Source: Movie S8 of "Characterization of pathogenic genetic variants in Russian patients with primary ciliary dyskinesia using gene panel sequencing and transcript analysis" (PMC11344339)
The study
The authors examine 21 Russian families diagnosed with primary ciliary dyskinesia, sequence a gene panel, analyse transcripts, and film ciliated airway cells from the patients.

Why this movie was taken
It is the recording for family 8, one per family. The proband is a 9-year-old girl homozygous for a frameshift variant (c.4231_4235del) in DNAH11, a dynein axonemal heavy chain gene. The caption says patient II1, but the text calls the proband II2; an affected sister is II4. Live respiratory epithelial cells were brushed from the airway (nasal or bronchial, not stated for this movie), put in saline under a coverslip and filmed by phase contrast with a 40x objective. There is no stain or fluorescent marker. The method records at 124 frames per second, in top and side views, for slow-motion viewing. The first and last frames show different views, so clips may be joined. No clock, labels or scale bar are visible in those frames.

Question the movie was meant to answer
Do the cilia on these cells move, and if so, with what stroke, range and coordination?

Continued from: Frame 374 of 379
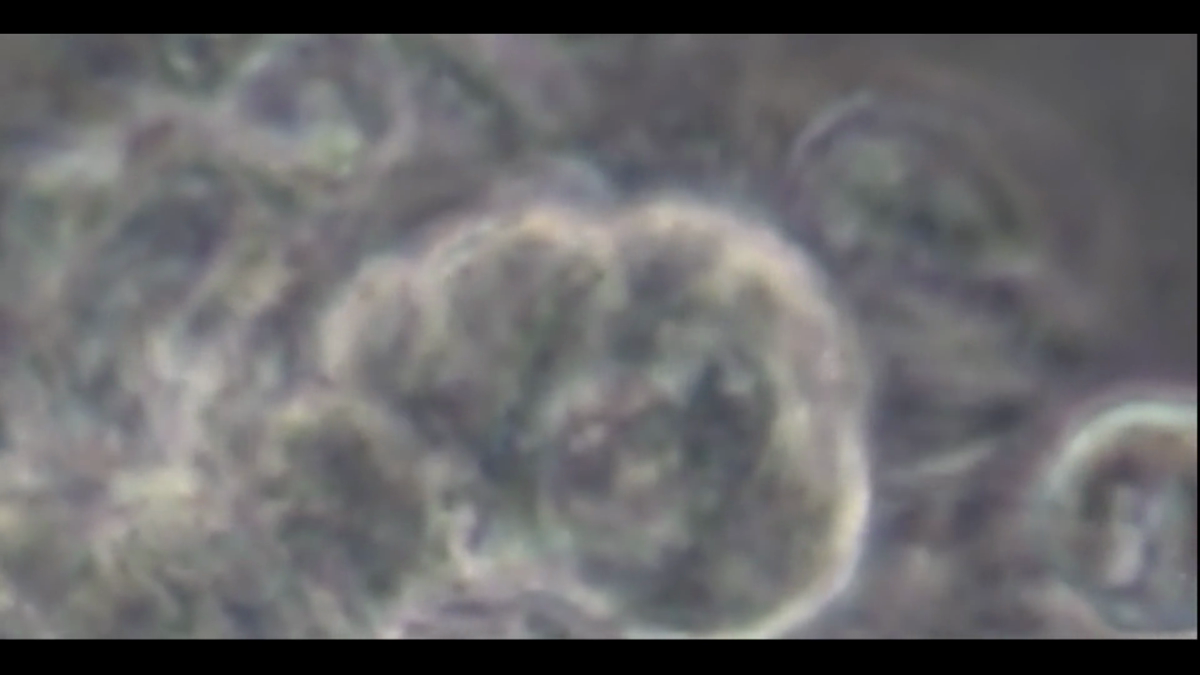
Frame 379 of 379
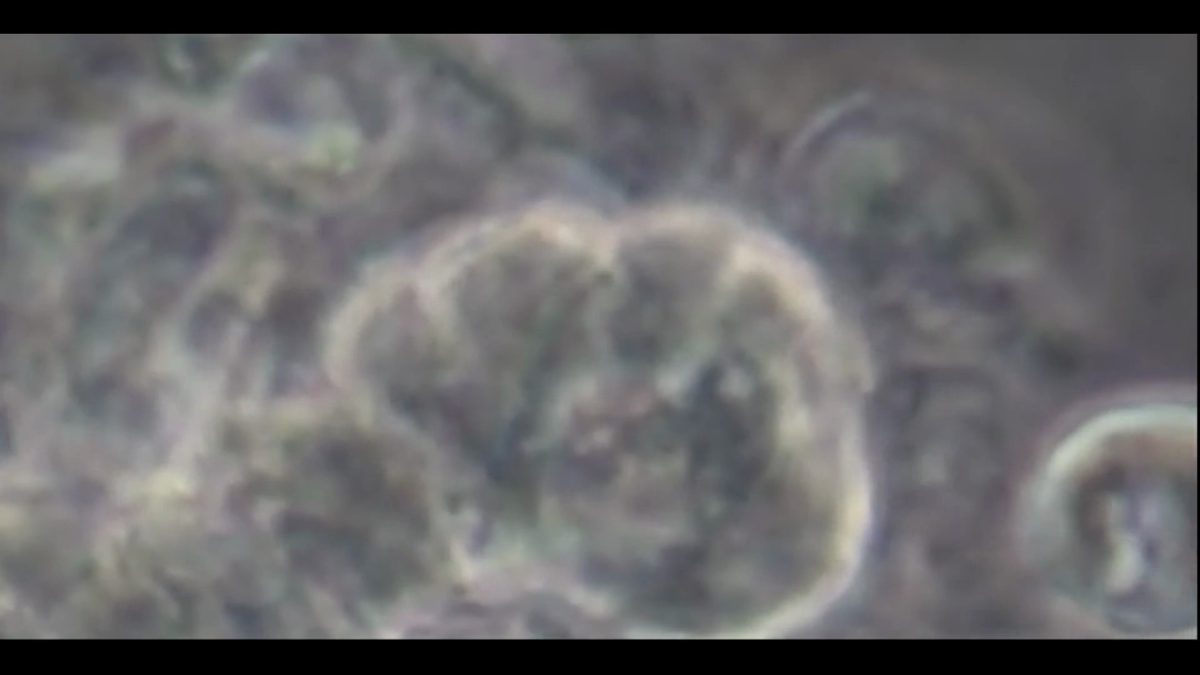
Cilia between the clump and the round cell run through most of another cycle in these last frames. A slanted, nearly straight bright strand flattens into parallel ones, then arches so that its outer end turns down, and finally fades as the shafts fold toward the clump. The same sequence occurred about 8 frames earlier, so it is one beat of the regular rhythm. The clump's margin hardly moves, which places the bending in the axonemes.

The flexible arch shows that these shafts are not stiff. The five steps last roughly 40 to 50 ms, so the beat remains near 12 to 15 per second. Fine strands at the upper shoulder sharpen again, at a different moment of their own cycle.

The round cell swings along the flank, edges slightly toward the clump and starts back, as it has in every cycle. Over about 18 cycles it has gained almost no distance. Her cilia can beat strongly, at a near-normal rate, but this movie shows no transport of that cell, and it cannot tell whether a wave travels between cells.

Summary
Airway cilia bend when ATP-driven dyneins slide the microtubule doublets of the axoneme; coordinated beating then moves mucus. DNAH11 serves the outer arms of the proximal axoneme, so its loss should weaken bending near the base while leaving other dyneins in place. At the stated camera rate the whole movie covers about 3 s, or nearer 4 s if camera frames were dropped in conversion, as a regular larger step between frames suggests.

In the first strip (frames 1–229), cilia around the end cell quivered throughout, leaning, bunching and separating every few frames without a full stroke. The motion was irregular, with a weak rhythm near 12–15 per second. Cilia along the middle of the strip were nearly still. Shed cells and particles stayed put.

A second group of cells follows a clip join at frame 230. Its cilia beat vigorously from the start, repeating about every 8 frames, or 12–15 per second. Between the clump and the round cell, shafts extended, swept, curled and folded back in each cycle. The round cell rocked with nearly the same rhythm, about 18 times, but was not carried away. Dyneins that do not need DNAH11 probably drove this bending.

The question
The cilia move, but not alike. On the clump they beat at 12–15 per second, near the healthy rate of about 12 at room temperature (PMC8305583), with a broad, flexible stroke that probably includes power and recovery phases (frames 230–379, clearest at 340–355 and 364–379). On the first strip the end cell's cilia only quiver and those in the middle are almost immotile (frames 1–229). Shafts within one patch bend together, whereas other parts of the clump beat at different rates; a wave between cells could not be shown. Nothing showed directed transport. Mixed motility fits other DNAH11 patients, whose cilia range from static to very fast (PMC7690114), but without a healthy control, and with brushing injury possible (PMC7700393), the movie alone cannot assign the cause.

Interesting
1. Motility differs greatly between cells that share one genotype: a quiver on the strip, strong beating on the clump. Some cells may be injured or short of ATP, or residual dynein activity may vary. Confidence is high for the difference, low for its cause. Film many cells with a viability dye, then repeat after culture and ciliary regrowth.

2. The round cell rocks with nearly every beat and its inclusion tilts about 40 degrees, yet it gains almost no distance (frames 230–379). The return stroke may undo the forward push, or the cell may be tethered or confined under the coverslip. Confidence is high for the rocking, low for the reason. Track free tracer beads around beating cilia, here and in healthy cells.

3. Cilia around the clump beat at different rates: about 8 frames per cycle beside the round cell, but nearer 9 to 10 and 6 to 7 beside the opposite lobe. Neighbouring cells may have lost mechanical coupling, or their energy and calcium levels may differ. Confidence is moderate. Map beat frequency and phase cell by cell in intact sheets from this patient and from controls.

